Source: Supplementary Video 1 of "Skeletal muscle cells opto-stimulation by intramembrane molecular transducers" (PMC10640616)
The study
The authors load C2C12 cells (a mouse skeletal muscle line), differentiated into multinucleated myotubes, with Ziapin2, a light-sensitive azobenzene molecule that sits in the plasma membrane. They test how the myotubes respond to light pulses and compare this with electrical stimulation.

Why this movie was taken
It is the 0.5 Hz example in a set of three pulse frequencies (0.5, 1 and 2 Hz). Cells were grown on PDMS film printed with fibronectin lines and matured for about ten days. They were given 25 µM Ziapin2 for 10 min, then imaged at room temperature in extracellular solution. Single grey-level transmitted-light view, no fluorescent marker, 20x objective. According to the methods, 470 nm pulses of 200 ms (42 mW/mm²) are given as a 30 s train, starting about 20 s into the recording, which continues several seconds after the train; whether the file keeps this full timing is not stated. No clock is printed. Scale bar 100 µm. Many file frames are repeats.

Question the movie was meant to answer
Do the myotubes move before, during or after the light pulses, which ones, and with what timing?

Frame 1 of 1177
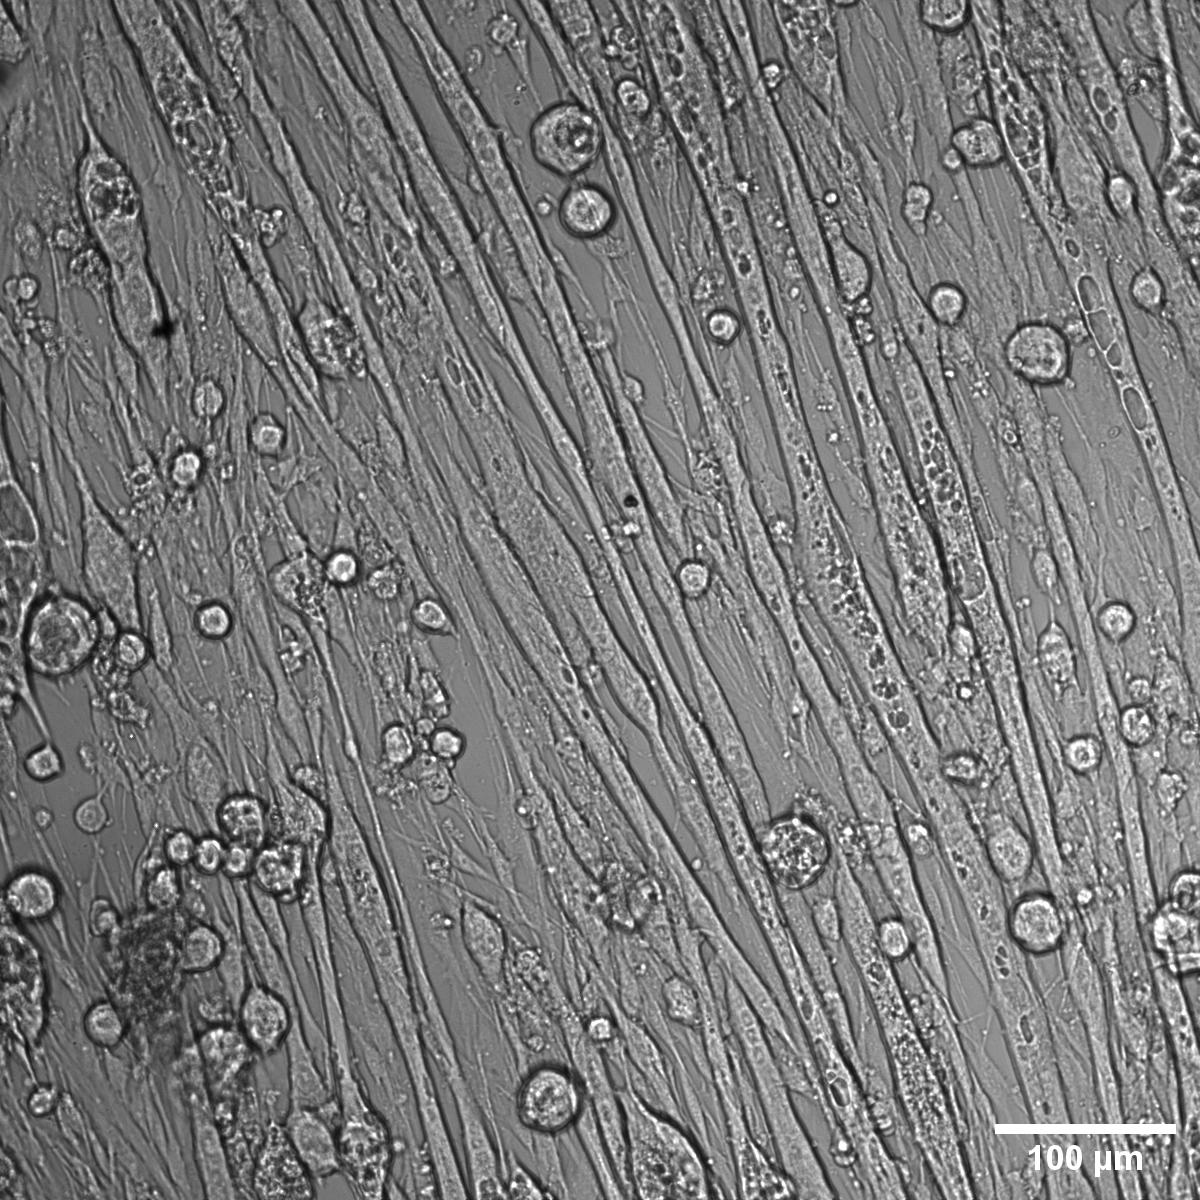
The skeletal myotubes here are long syncytia made by fusion of C2C12 myoblasts, and they lie nearly parallel, as expected if they followed the printed fibronectin lines. Many run for hundreds of micrometres at fairly even width, and thin unfused cells fill the gaps between them. In mature myotubes, depolarization of the membrane moves the voltage sensor Cav1.1, which opens RyR1 on the sarcoplasmic reticulum; the released calcium lets myosin pull on actin, and the cell shortens until SERCA pumps the calcium back.

Ziapin2 is meant to start that chain without electrodes. In other cells, its dark form thins the membrane and raises capacitance; light switches its shape, capacitance drops, and a brief hyperpolarization is followed by a depolarization that can reach spike threshold. The 0.5 Hz train leaves two seconds between pulses, probably enough for a full twitch and relaxation.

By the stated protocol these cells have not yet been lit, but one still frame cannot show whether they are quiet or twitching spontaneously. The culture is mixed in health: several myotubes carry rows of vacuoles, and rounded, probably dying or detached cells sit among them. Such cells could be dragged passively by a contracting neighbour, so movement alone will not identify the responder.

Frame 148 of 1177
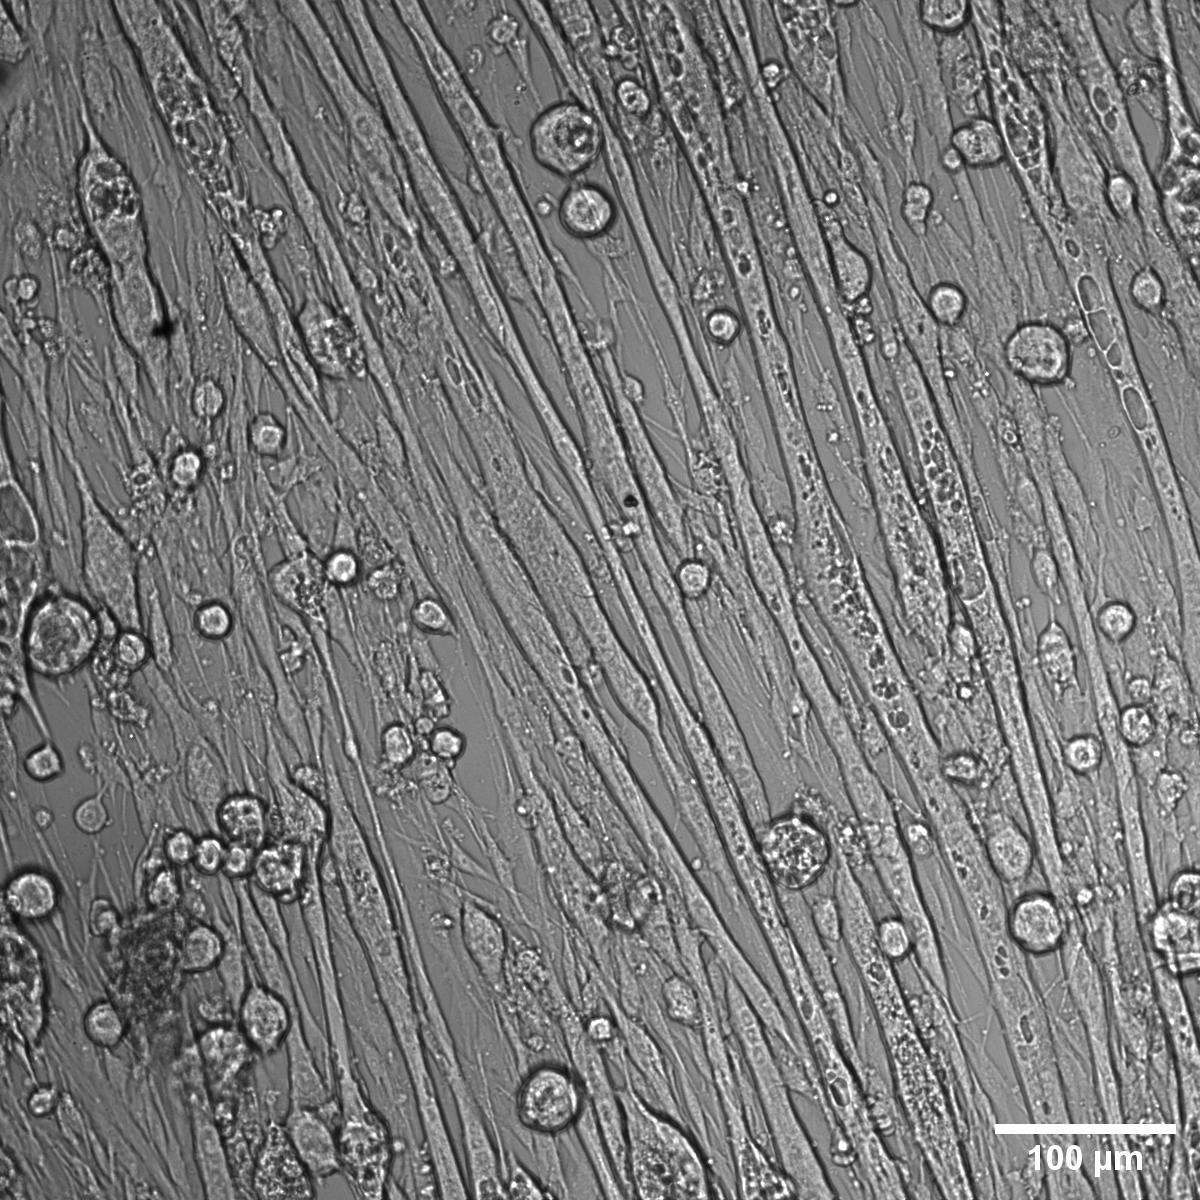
The myotubes stay at rest through this stretch: their edges, their vacuoles and the rounded cells lying against them hold the same positions throughout. The membrane is therefore probably still near its resting potential, with Cav1.1 not activated, RyR1 mostly closed and SERCA keeping cytosolic calcium too low for myosin to pull on actin.

This speaks to the earlier doubt about spontaneous activity. Cultured myotubes can twitch on their own, but no fibre here moves by more than about a tenth of a micrometre, and the stretch is followed closely enough, about every 0.1 s, that a brief twitch should not escape. Ziapin2 already in the membrane, together with the transmitted imaging light, does not put these cells into contracture or set them twitching. No light pulse arrives in this stretch, so it gives the still baseline against which any later, pulse-timed movement can be judged.

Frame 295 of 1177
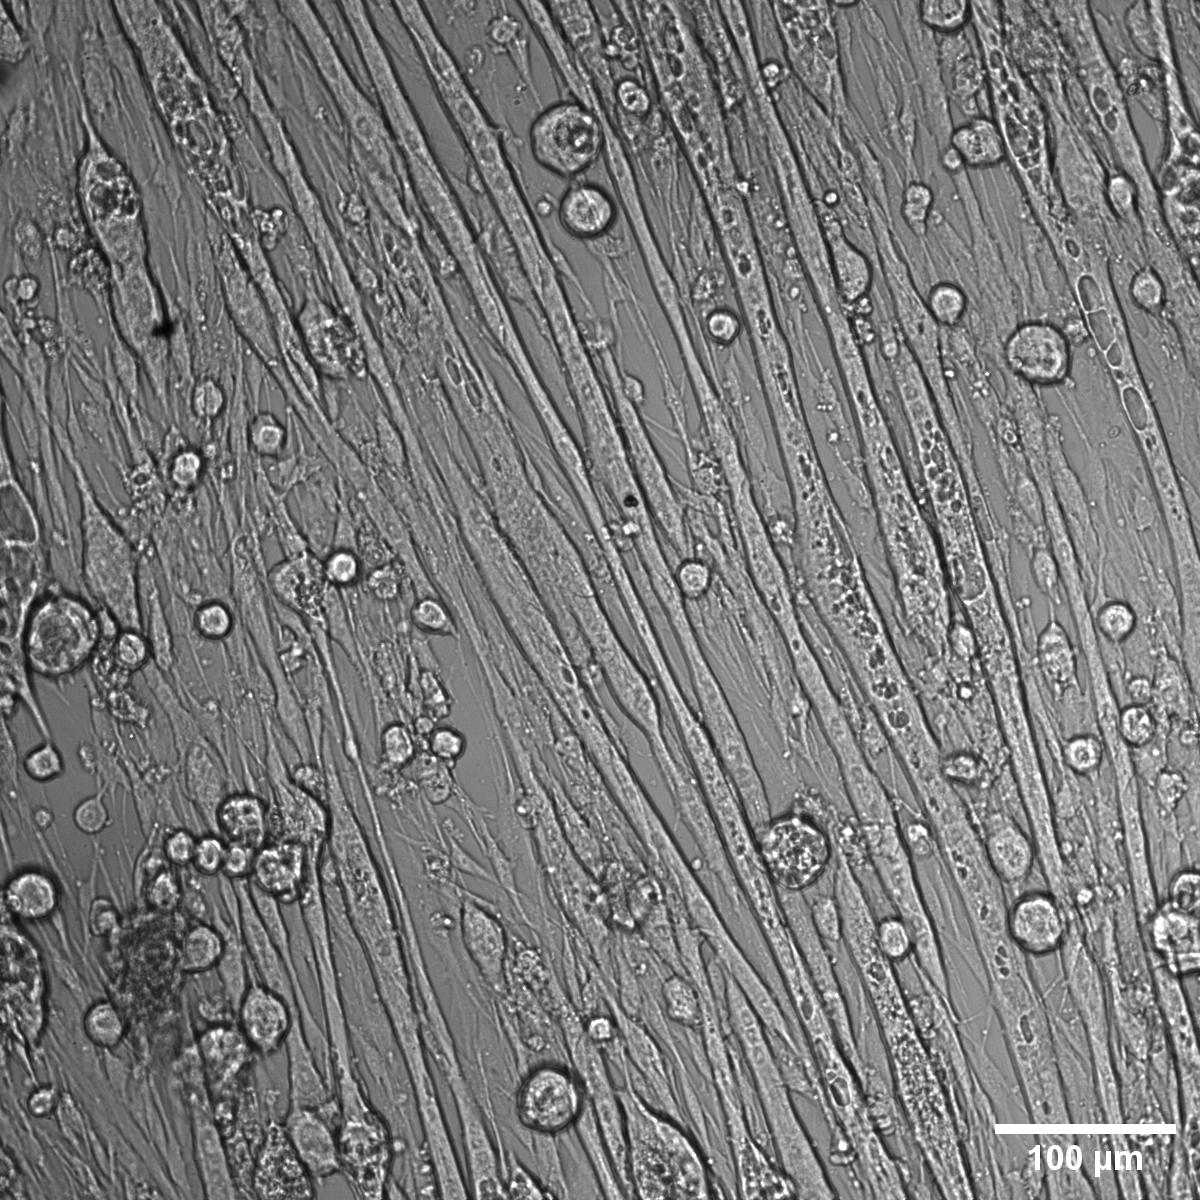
The myotubes remain mechanically quiet. Their edges and vacuoles, and the rounded cells attached to them, hold their places, including in the vacuolated myotubes where a small pull would easily show. No cell has built up lasting tension, and cytosolic calcium probably stays below the level that frees actin for myosin. The vacuoles also do not enlarge and no blebs appear on the myotubes, so Ziapin2 causes no visible acute membrane damage over this stretch.

A quarter of the file has now passed and no pulse has come, so this stillness extends the baseline and is not a failed light response. Followed about every 0.1 s, no fibre makes even a short twitch, so spontaneous contraction is unlikely to confuse the test. Stillness alone cannot show whether these myotubes are able to contract: immature sarcomeres or weak Cav1.1–RyR1 coupling would look the same at rest.

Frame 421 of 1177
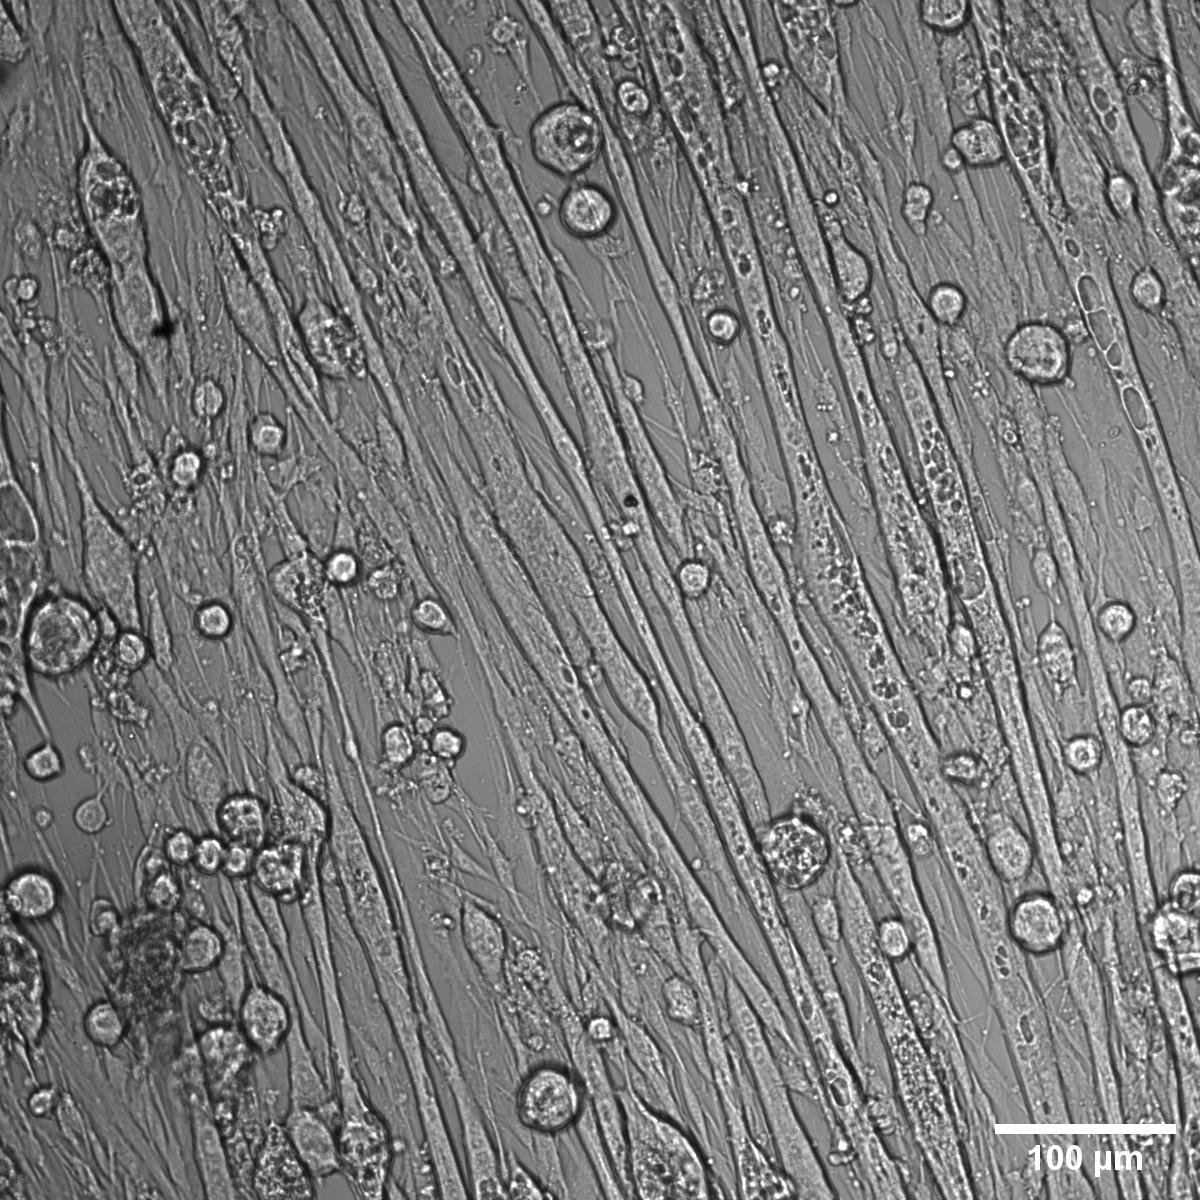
The myotubes are still at rest, but the first light pulse reaches them just as this interval ends. Until then their edges, vacuoles and attached rounded cells keep their positions, and no fibre twitches by itself. Small jolts that shift the whole field together, cell-free gaps included, are not contractions, since no myotube moves relative to its neighbours.

In the last moment the whole field, gaps between cells included, brightens slightly, which is most simply stray stimulus light. This fixes the start of the train, and the main myotubes have not moved yet. That is expected if Ziapin2 acts as in cardiomyocytes, where light first brings a hyperpolarization within a few milliseconds and only then a depolarization that can fire an action potential (PMC9984557). If so, these membranes are probably passing through the phase that moves Cav1.1 away from activation, and any calcium release still lies ahead. The baseline can be called quiet with confidence, so movement after this pulse can be set against it.

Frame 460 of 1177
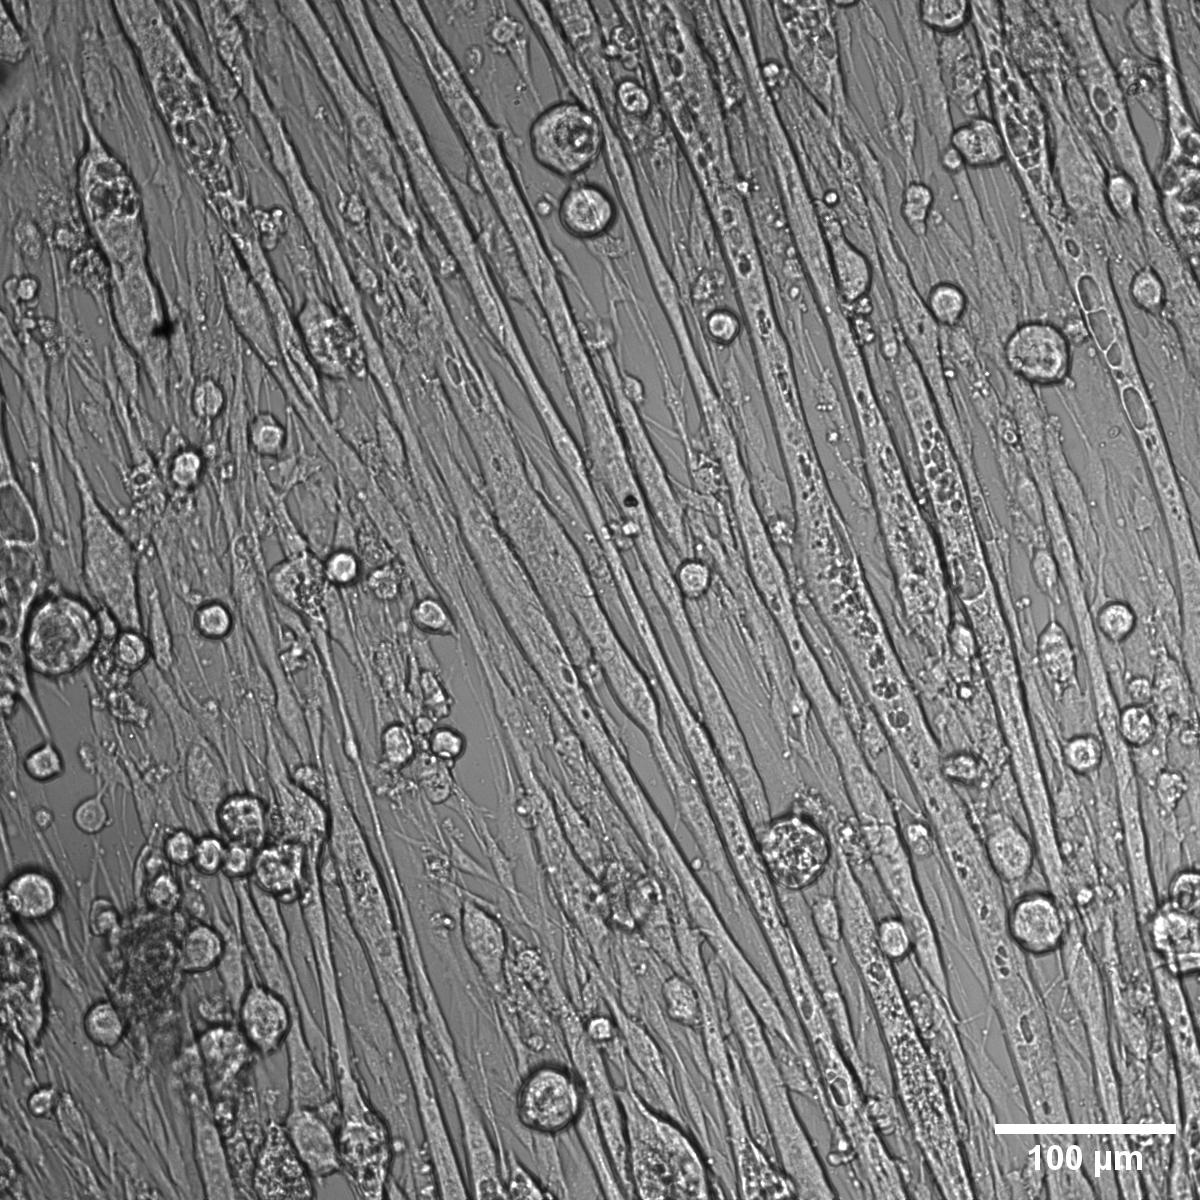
The first light pulse makes a group of myotubes twitch. The light lasts about 0.2 s, and the broad central myotube, the broad myotube beside the rounded cluster and one beside a granular rounded cell begin to shorten just as it ends, peaking about 0.35 s after light onset (taking the pulse spacing as 2 s). Points on the central myotube slide toward its middle from both ends, by up to about 3.6 µm, and a segment of about 180 µm shortens by 2–3 percent. That convergence marks active shortening and not drift.

The cells have fallen to half by about 0.5 s, fitting a single calcium release cleared by SERCA, although the central myotube stays about 0.4 µm short of its starting position. The slender myotube next to the cluster moves only about 0.35 µm and is probably dragged; a large rounded cell rides about 1.2 µm. Myotubes on the side of the field away from the cluster, including ones packed with vacuoles, do not move. Excitation is therefore restricted to certain cells under shared light. The frames do not show voltage or calcium, nor what Ziapin2 contributes.

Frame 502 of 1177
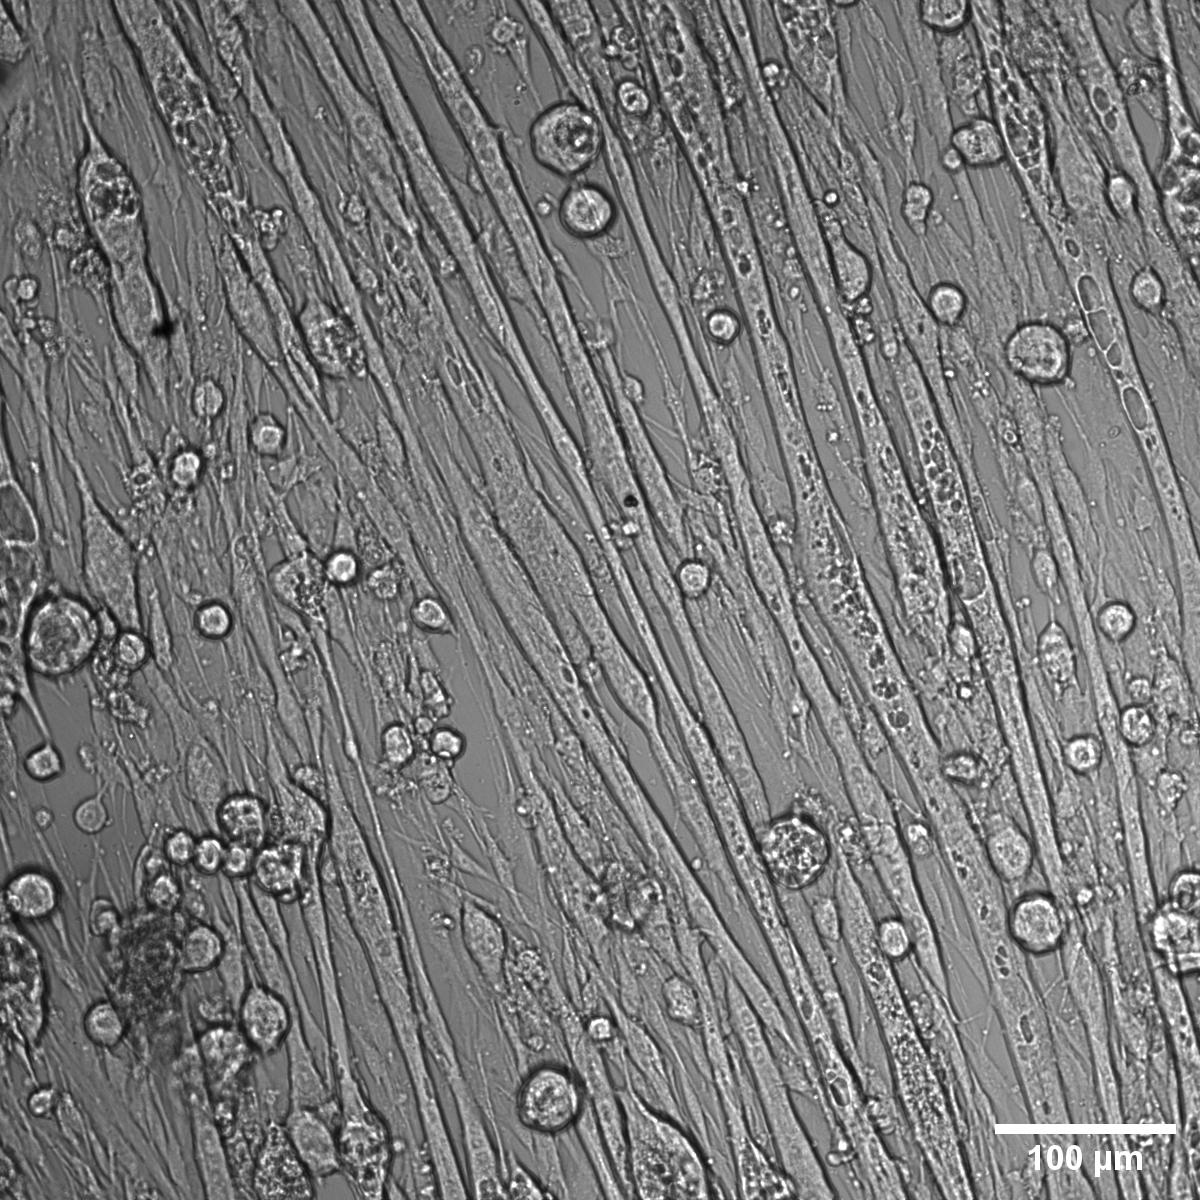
The same myotubes twitch again after the second pulse, so the movement is following the light. The broad central myotube and the one beside the rounded cluster stay still while lit, shorten as the light goes off and then relax, each returning almost the same excursion as before (about 3.8 and 2.9 µm). The third pulse comes as the interval closes, and the cells are starting to shorten once more.

A repeat in the same fibres, with the same delay and nearly the same size, makes spontaneous twitching a poor explanation. It is what one released packet of calcium per pulse would give, with stores refilled within two seconds. Recovery is not quite complete: before the third pulse the central myotube rests about 0.7 µm toward its shortened position, more than after one twitch. Slow crossbridge detachment or a yielding anchorage could cause this, and the frames cannot tell which. The far-side myotubes, smooth and vacuolated, again do not move.

